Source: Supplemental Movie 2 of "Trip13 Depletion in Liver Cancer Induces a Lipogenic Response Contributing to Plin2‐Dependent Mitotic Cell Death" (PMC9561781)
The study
The authors use siRNA to lower the level of Trip13, an AAA+ ATPase linked to the spindle assembly checkpoint, in human liver cancer cell lines, and test what this does to cell division, metabolism and growth.

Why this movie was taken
It shows living, unsynchronized HLF cells (human hepatocellular carcinoma line) transfected with siTrip13, at day 2 after transfection. The companion Movie 1 shows cells given control siRNA. The file's caption says Movie 2, but the frames carry no treatment label. The cells stably express H2B-mCherry (red, chromosomes) and Aurora kinase A-GFP (green, a mitotic kinase used here to follow microtubule organizing centers). Single panel, confocal microscope, one picture per minute according to the methods. A printed counter runs from 00:00:00:00 to 00:00:03:44; its units are not explained and may not be real time. The last frame is black apart from the counter and a software watermark. No scale is given.

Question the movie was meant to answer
How do the chromosomes and the Aurora kinase A signal behave over time in Trip13-depleted cells during mitosis?

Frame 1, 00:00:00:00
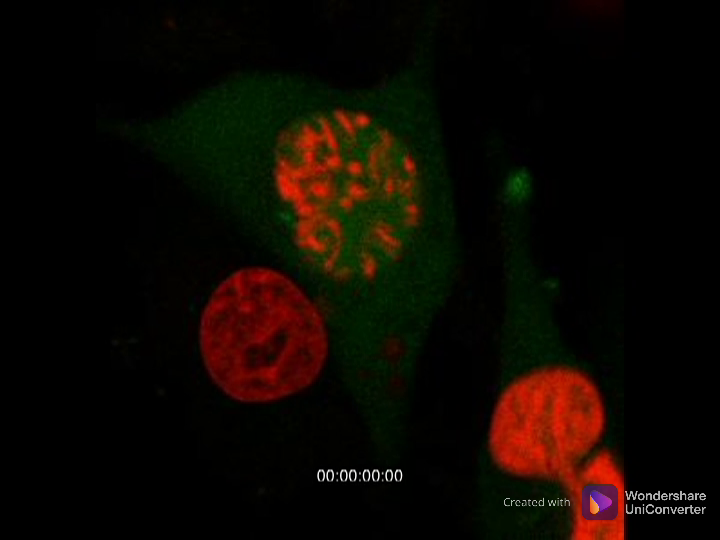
The central HLF cell is entering mitosis, in late prophase, with its nuclear envelope probably still largely intact. H2B-mCherry shows its chromatin condensed into separate rods and curls that fill the outline of the nucleus, and the cell has not yet rounded up. Aurora A-GFP is almost twice as strong between the chromosomes as in the cytoplasm, and this excess ends at the nuclear edge. In other human cells Aurora A builds up inside the nucleus from late G2 to prophase, where it primes the centromere and checkpoint machinery (PMC5223110). One weak Aurora A focus sits in a notch at the nuclear edge, probably a microtubule organizing center; a partner may lie outside this optical plane.

The neighbour touching it is in interphase, with smooth chromatin, dark nucleoli and almost no Aurora A, as expected because cells degrade the kinase after mitosis and rebuild it in G2. Another cell carries a bright Aurora A spot in a process far from its nucleus, whose identity is unclear.

Unattached kinetochores convert open Mad2 into an anaphase inhibitor, and Trip13, with p31comet, recycles Mad2. In other human cells, losing Trip13 just before mitosis delays anaphase, whereas losing it for many hours leaves too little open Mad2 and hastens exit (PMC6195577). The test is whether this cell forms two poles, aligns its chromosomes and separates them.

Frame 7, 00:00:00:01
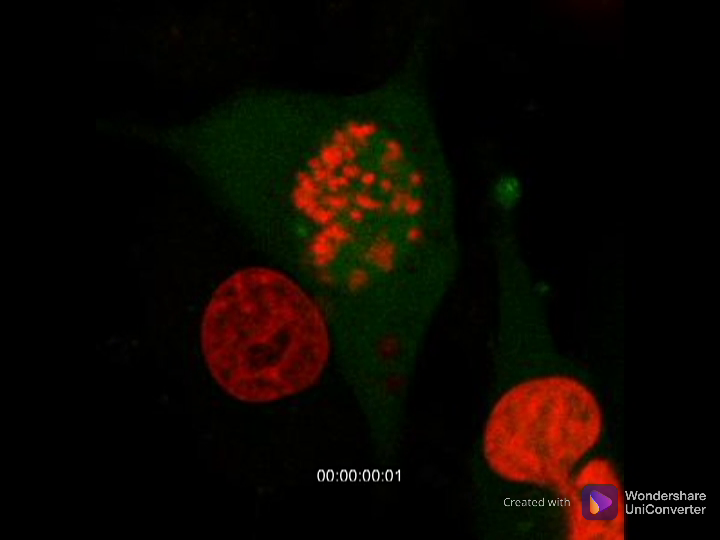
The nuclear envelope is now giving way, and the cell is passing into early prometaphase. The Aurora A excess among the chromosomes has dropped from almost twice to about 1.6 times the cytoplasmic level and its edge has softened, as expected when nuclear Aurora A mixes with the cytoplasm. The H2B-mCherry rods and curls have become shorter, brighter and more separate clumps, and the smooth rim they traced has become ragged, as expected once chromosomes lose their attachment to the envelope. Cytoplasmic condensin I has probably gained access to the chromatin and is shortening the chromosome arms, although rods cut end-on in a slightly different optical plane would also look like dots. The chromosome cloud has contracted only a little, and the cell's upper margin has drawn inward, perhaps the start of mitotic rounding.

The single weak Aurora A focus has moved inward with the chromosomes and still sits in the same notch, so it probably marks a pole-forming centrosome. No second focus, spindle-like Aurora A signal or metaphase plate is visible. With chromosomes still scattered, most kinetochores are presumably unattached, so the checkpoint should be signalling; its strength after Trip13 depletion cannot be judged yet.

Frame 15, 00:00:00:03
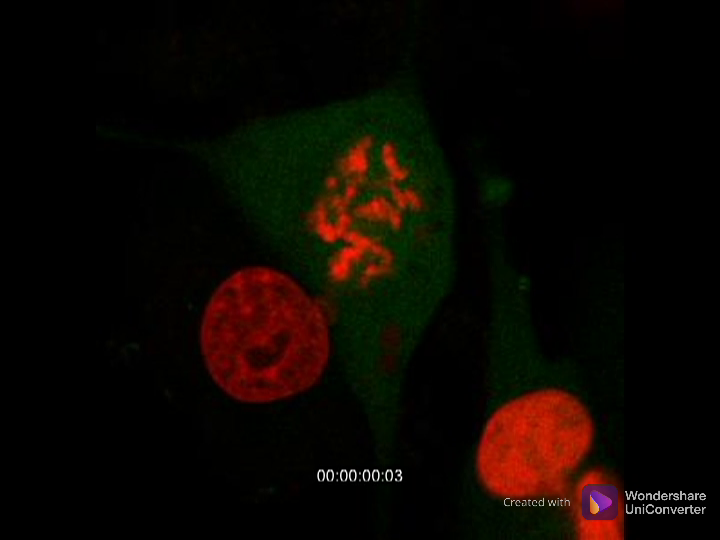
The cell is in prometaphase, and its chromosomes are being gathered inward. Aurora A among the chromosomes has continued to even out, to about 1.4 times the cytoplasmic level, so the former nucleus is no longer a sharply bounded compartment. The scattered H2B-mCherry clumps now form thicker, winding groups in a smaller cloud, and several outlying chromosomes have joined it or left the optical plane. Spindle microtubules and kinetochore motors such as dynein probably drive this, although contraction of actin around the nuclear remnant can also pull chromosomes together early in prometaphase. Many chromosomes now lie lengthwise as bent rods, so the shortening I described earlier was probably in large part rods seen end-on.

The Aurora A focus in the notch is no longer visible, while the diffuse cytoplasmic pool persists. The centrosome has probably moved out of the plane, since loss of the pole would be unusual at this stage; neither one nor two poles can be claimed. The cell's broad side has pulled in, consistent with slow rounding. Without a plate or any separation, the movie does not yet show whether Trip13 depletion alters checkpoint timing.

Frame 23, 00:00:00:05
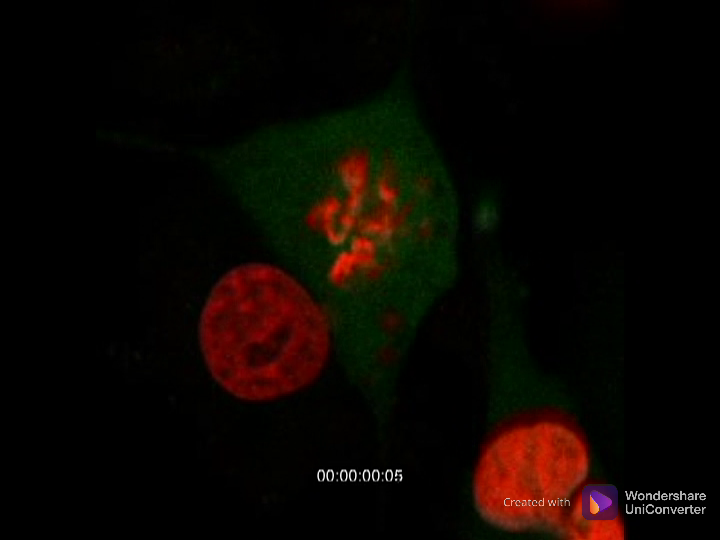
The cell is still in prometaphase, pulling its chromosomes into a tighter group without yet forming a plate. The H2B-mCherry clumps have closed in, especially from the top and the far side, while a few small bodies lie apart near the cell's broad edge. These may be chromosomes not yet captured by the spindle, or ones just entering the optical plane. Two dim, round bodies with H2B signal also persist in the lower process. Aurora A is clearly weaker inside them than in the cytoplasm around them, so they are probably enclosed by membrane, such as micronuclei, or are weakly fluorescent droplets or vacuoles, rather than free chromosomes.

Aurora A remains diffuse elsewhere, with no visible pole; pale edges on the chromosomes probably come from blending of successive pictures, not kinase binding. The cell has not rounded further and its broad edge bulges slightly again, which weakens my earlier reading of slow rounding.

The touching neighbour stays in place, but the other interphase cell appears to be migrating: its nucleus moves away while the bright tip of its process follows. That Aurora A spot is therefore probably cytoplasm in a retracting tail rather than an organizing center.

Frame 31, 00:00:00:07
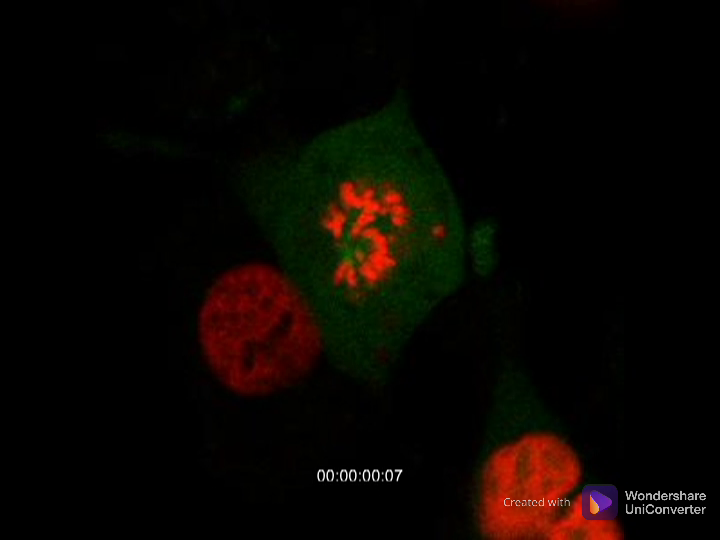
The cell is now organizing its chromosomes around a spindle pole. Aurora A has reappeared as a faint focus with short spokes, and the H2B-mCherry chromosomes curve around it in a horseshoe open toward the interphase neighbour. The focus lies near the old notch, so it is probably the same centrosome back in the optical plane, with Aurora A now also on the microtubules it nucleates. Chromosome arms pointing away from it would fit polar ejection by chromokinesins. A one-sided arc could mean a monopolar spindle, but an early bipolar spindle seen obliquely would look similar; a second pole is not visible.

The chromosomes are shorter, thicker and more distinct, consistent with continued condensation. One body remains apart near the broad edge and is now sharper, probably an uncaptured chromosome, which should keep the checkpoint signalling if its kinetochores are unattached.

The cell's side corner and lower process have withdrawn, so rounding is now clearly under way.

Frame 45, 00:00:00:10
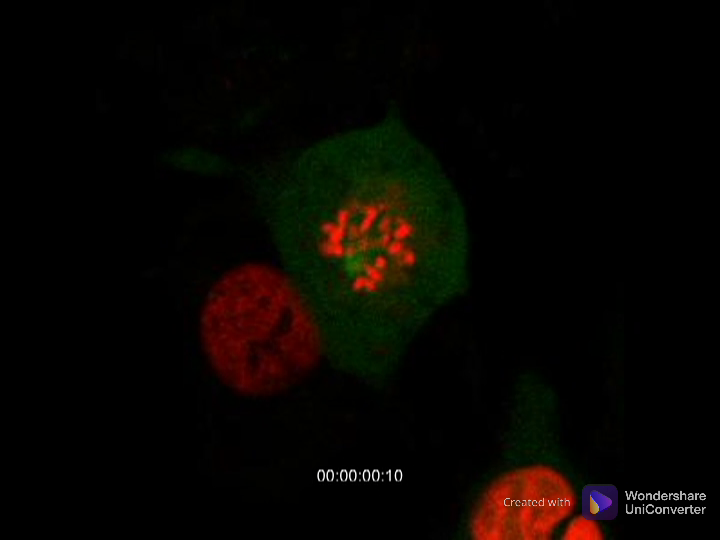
The cell is still in prometaphase and has rearranged its chromosomes from a horseshoe into a looser, nearly closed ring around a clear centre. In other human cells, chromosomes often form such a ring around the young spindle, where their kinetochores meet many microtubules before they align. The Aurora A focus at the ring's open side brightened from about 2.7 to 3.5 times the cytoplasmic level, keeping its spokes, and then fell back. The gain would fit more kinase loading onto the pole and its microtubules, but a pole drifting through the optical plane would also do this. A bipolar spindle seen obliquely would fit this off-centre pole, but with no second pole visible, a monopolar spindle remains possible.

The isolated H2B-mCherry body faded in place rather than travelling inward, so it probably left the optical plane; its capture cannot be claimed.

The cell is rounding further, drawing in its corners and leaving a thin attached process. The migrating cell's bright Aurora A tip has been pulled back into its trailing process, which strengthens the retracting-tail reading.

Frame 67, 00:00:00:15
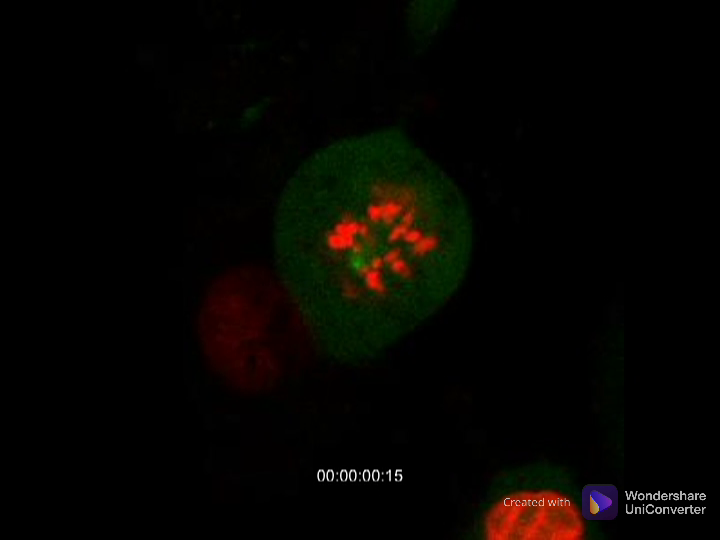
The cell remains in prometaphase: its chromosomes keep changing places around the clear centre but do not line up. The H2B-mCherry ring breaks into clusters, briefly tightens, then reopens as a looser ring, with blurred chromatin at its margin showing that some chromosomes lie outside the optical plane. Kinetochores are probably still gaining, losing and correcting microtubule attachments, so the checkpoint would be expected to keep signalling; how strongly it does so after Trip13 depletion is not visible.

The Aurora A focus faded almost into the spindle haze and then returned, compact and about four times as bright as the cytoplasm, at the ring's open side. Such a quick loss and return probably comes from the pole leaving and re-entering the optical plane, although more kinase may also be gathering on it. A second pole is still not visible, so monopolar and obliquely viewed bipolar spindles both remain possible.

The cell has rounded markedly, smoothing most of its outline and drawing in its processes, probably through cortical actomyosin tension and osmotic pressure. The neighbour's nucleus has dimmed and lost its crisp nucleoli, more likely from leaving focus than from losing H2B.

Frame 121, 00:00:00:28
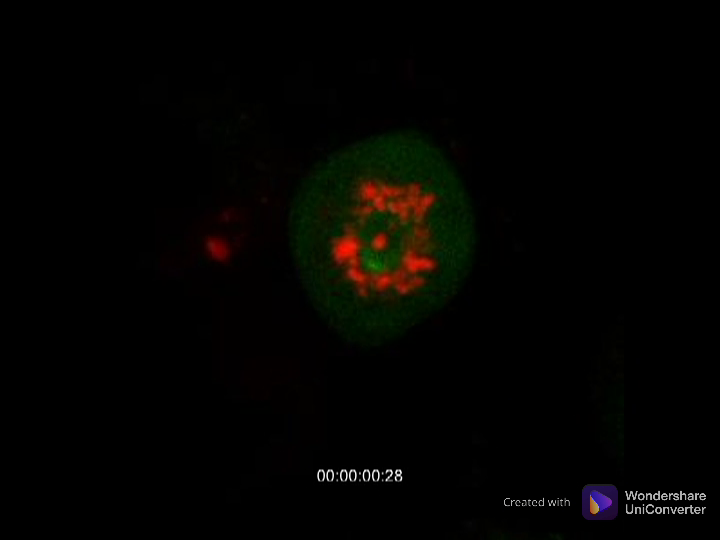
The cell is still held in prometaphase, and its chromosomes now surround the visible spindle pole. The Aurora A focus brightened to about seven times the cytoplasmic level and held near that for most of the interval, as expected if Aurora A is gathering on a maturing pole, while the H2B-mCherry ring closed around it. This could be a monopolar rosette or a bipolar spindle viewed nearly pole-on with its second pole in another plane. At the end the focus became a dimmer patch, but the optical plane jumped just then: the neighbour's nucleus came sharply into view for one picture and was gone in the next. The dimming therefore need not mean kinase loss.

One chromosome near the pole appeared, faded and reappeared, while the others regrouped without forming a plate. Attachments are probably still being corrected, and the lack of anaphase is compatible with an active checkpoint but does not prove it.

The cell drew in a bulb-tipped process and became nearly round. A compact H2B body, dim beside the cell until then, became bright with the change of plane; its origin is unclear.

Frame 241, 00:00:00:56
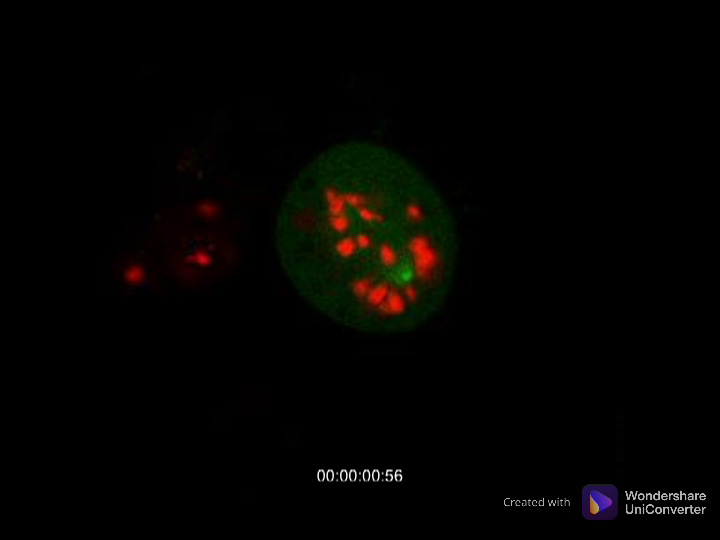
The cell now shows evidence of two spindle poles: Aurora A foci appear on opposite sides of the chromosome ring, first alternately and then together for about half a dozen successive pictures. This argues against the monopolar reading; the alternation is probably the poles tilting through the optical plane. By the end only the pole nearer the lower cortex is sharp, with chromosomes fanned around it, and the pole-to-pole axis has turned oblique.

The cell is still in prometaphase. The H2B-mCherry ring opened into two arcs, but this is not anaphase, because the arcs lie outside the poles, whereas separating chromosomes would lie between them. Many chromosomes therefore seem to sit behind or around a pole, perhaps attached to that pole alone, while only a few lie between the poles. Such attachments would be expected to keep the checkpoint active, consistent with no anaphase yet. A faint body near the cortex also stays apart, but it excludes Aurora A like the bodies seen in the lower process, so it is more likely a micronucleus or vacuole than an unattached chromosome.

Outside the cell, several H2B bodies come and go, possibly micronuclei or fragments of a dying nucleus.

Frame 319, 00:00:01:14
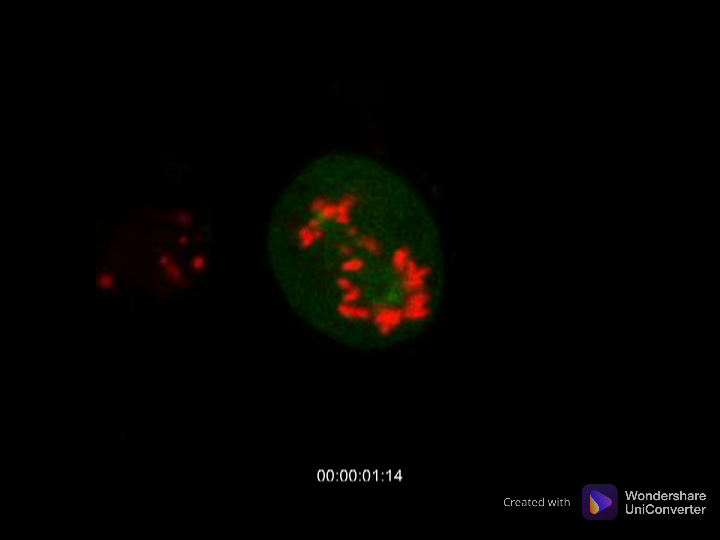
The cell is still in prometaphase, with its chromosomes collecting around two separated centres instead of meeting midway on a plate. The H2B-mCherry chromosomes drew into a small group and a larger horseshoe around the lower Aurora A pole, leaving a gap that was partly refilled by a few chromosomes. The groups' unequal sizes, the refilled gap and the chromosomes on the cortical side of the pole all argue against anaphase. Many are probably held at one pole by faulty attachments or inadequate plus-end transport, for example by CENP-E.

The lower pole stayed bright, with an Aurora A haze spreading inward, probably kinase recruited to spindle microtubules by TPX2, then dimmed as the chromosomes around it stayed sharp. Defocus could explain this as well as kinase loss. Late in the interval a distinct Aurora A focus, about four times the cytoplasmic level, lit up within the smaller group and then faded, so that group too sits around a spindle pole.

No chromosome separation has occurred, so Trip13 depletion, if this is the siTrip13 cell, has not visibly forced early anaphase.

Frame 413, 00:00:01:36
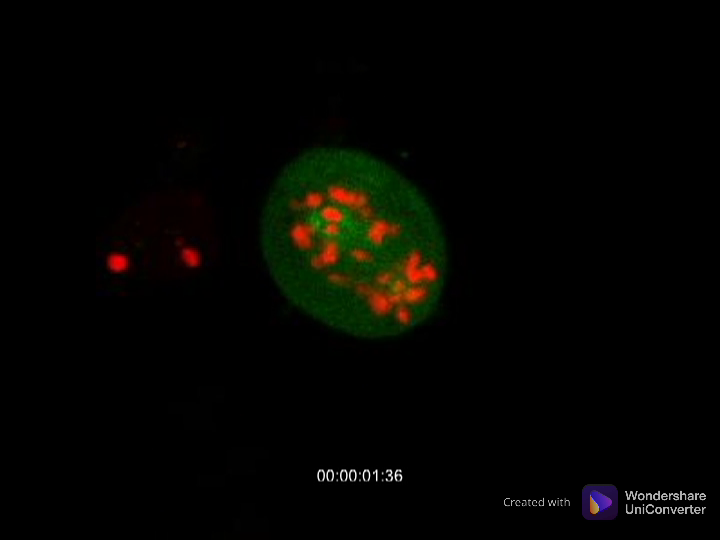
The cell has built a spindle with at least two poles, yet its chromosomes still do not align. Both Aurora A foci shine together through most of the interval, with faint haze reaching inward from each, which confirms the second pole and argues against a monopolar spindle. The diffuse Aurora A brightened about 1.6-fold within a few pictures near the start, too abruptly for new synthesis and probably a change in recording settings. Judged against that pool, the lower focus still regained its brightness, so its last dimming was probably defocus rather than kinase loss, and the fading of both at the end may be too.

The chromosomes along the inner limb of the lower horseshoe joined the upper group, making the two groups more equal. Each group briefly cupped the cortical side of its pole, resembling segregation, but chromosomes then reappeared between the poles and crowded around them. This was therefore regrouping within prometaphase, not anaphase. Polar chromosomes probably still lack stable attachment to both poles, which would keep the checkpoint signalling. Sister chromatids separating during a long arrest (cohesion fatigue) could also scatter chromatin, but sisters are not resolved here.

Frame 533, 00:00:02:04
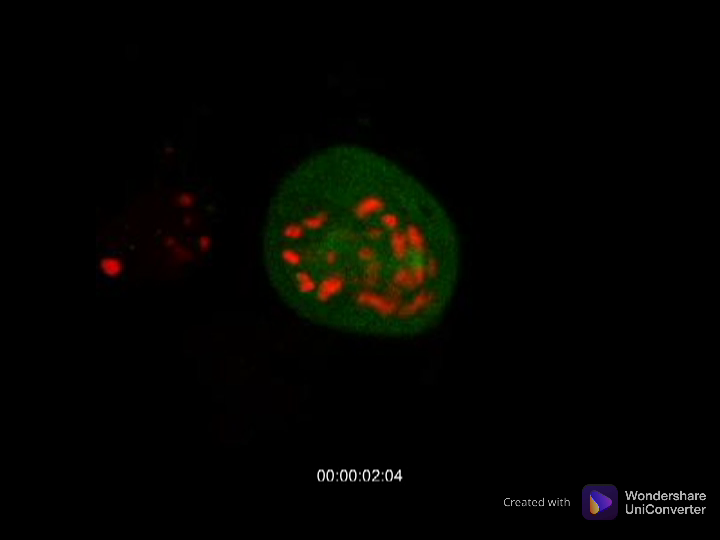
The cell is still in prometaphase and is turning its spindle without aligning its chromosomes. Both Aurora A foci shine together again, firmly supporting two poles. The upper pole sinks first, toward the level of the lower one; each then fades in turn, and the lower pole reappears higher along the cortex, so the pole-to-pole axis swings by about 30 degrees from oblique toward crosswise. Cortical dynein pulling on astral microtubules probably turns it. The poles also come about a quarter closer together, from real shortening or from tilt out of the optical plane.

Chromosomes from the two crowded groups mix between the poles, then spread into a wide, broken ring with an arc on the cortical side of each pole and only a few, mostly dim, between. The poles have not moved apart and chromosomes still surround them, so this is not anaphase. Many chromosomes probably still lack stable attachment to both poles, which fits continued checkpoint signalling. Aurora A dims at both poles by the end, again probably from defocus, since the diffuse pool persists.

Nearby, several small H2B bodies cluster in dim chromatin, which leans toward a fragmenting nucleus without proving cell death.

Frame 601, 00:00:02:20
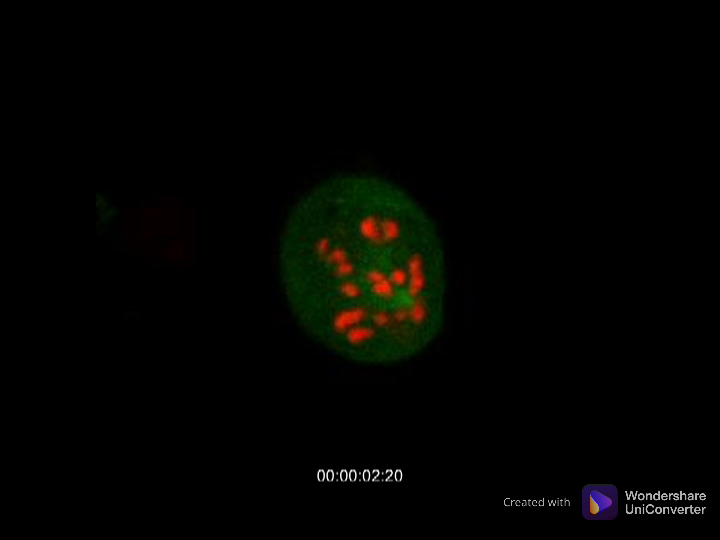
The cell remains in prometaphase, and its spindle is rocking rather than settling on an axis. The lower Aurora A pole first brightened near the cortex as chromosomes closed around it, with a weaker patch toward the upper group, so the axis swung back from crosswise to oblique. Changing cortical dynein pull on astral microtubules probably causes the swings.

Both foci then faded to haze as the H2B-mCherry ring lengthened with the cell, opened and regrouped. At the end one pole is distinct again, with chromosomes on several sides of it, others scattered far off, and no plate. They are still compact and do not form two separating masses, so anaphase has not begun; probably, unstable attachments still sustain the checkpoint.

The cell's section shrank while the neighbouring H2B bodies vanished, suggesting a focus shift, not cell shrinkage. Diffuse Aurora A has been dimming slowly, with H2B-mCherry dimming as well, so bleaching and defocus are likelier causes than degradation of the kinase.

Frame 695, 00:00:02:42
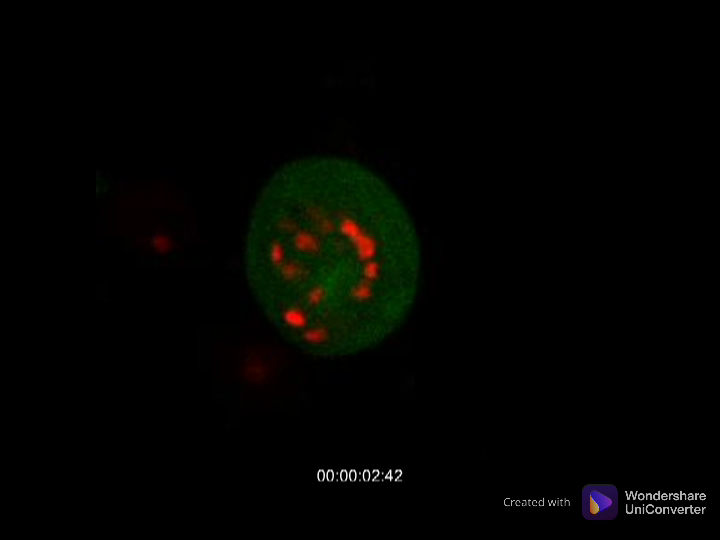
The cell is still in prometaphase: it holds two spindle poles at opposite ends for a while, but its chromosomes gather around them instead of aligning. Aurora A marks a sharp lower pole and a fainter upper one as the cell lengthens, and the H2B-mCherry chromosomes cluster around each. This resembled segregation, but the groups soon rejoined as a broken ring and no furrow formed, so it was not anaphase. Many chromosomes are probably still held near one pole, which would keep the checkpoint signalling.

The upper Aurora A focus then moved steadily inward to the middle of the cell over about ten pictures, while the lower pole was still visible and later faded. Such continuous travel identifies it as the upper pole turning or tilting inward rather than a new, extra pole; cortical pulling on astral microtubules is the probable driver. By the end, an elongated Aurora A haze, probably kinase on spindle microtubules, lies inside a chromosome arc, and the cell is rounder.

The cell's section is broad again and a neighbouring nucleus has come into view, supporting the focus shift I suggested. The persistent diffuse Aurora A gives no sign of the degradation expected at mitotic exit.

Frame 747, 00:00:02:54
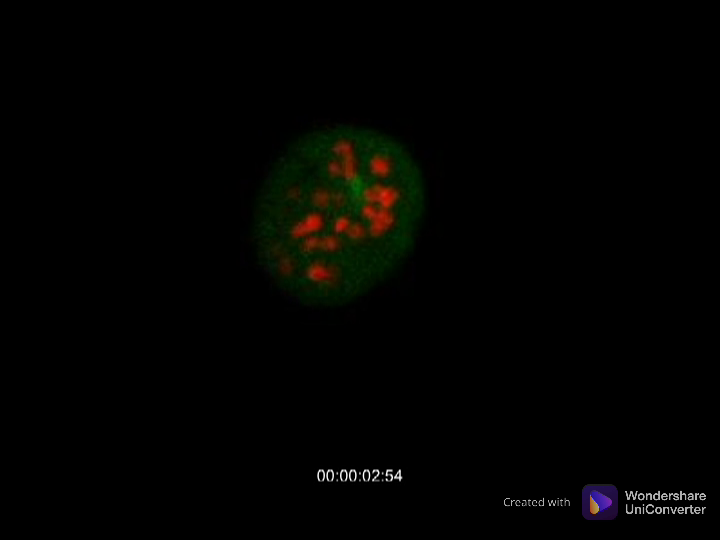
The cell is still in prometaphase, and its spindle has turned onto the other diagonal while its chromosomes spread along much of it without forming a plate. A sharp Aurora A focus with haze on both sides first shone near the middle of the cell, where the inward-moving pole had been. After the optical plane shifted, a focus appeared near the cortex on the lower side away from the former lower pole, opposite a haze that later sharpened into a bright upper pole. The pole-to-pole axis thus lies about a quarter turn from its earlier direction, as if both poles had travelled around together, probably pulled by cortical dynein. Two moving poles explain these foci, although an extra one is not excluded.

The H2B-mCherry arc broke up into many separate clumps strung obliquely across the cell, some close to the cortex. By the end, one group surrounds the upper pole while others trail toward the opposite side. Kinetochores are probably still gaining and losing attachments, which would keep the checkpoint signalling. Sister chromatids coming apart could also produce more, smaller clumps, but sisters cannot be resolved.

The diffuse Aurora A dimmed as the cell's section shrank and neighbouring H2B bodies vanished, so defocus is likelier than degradation; nothing indicates anaphase or mitotic exit.

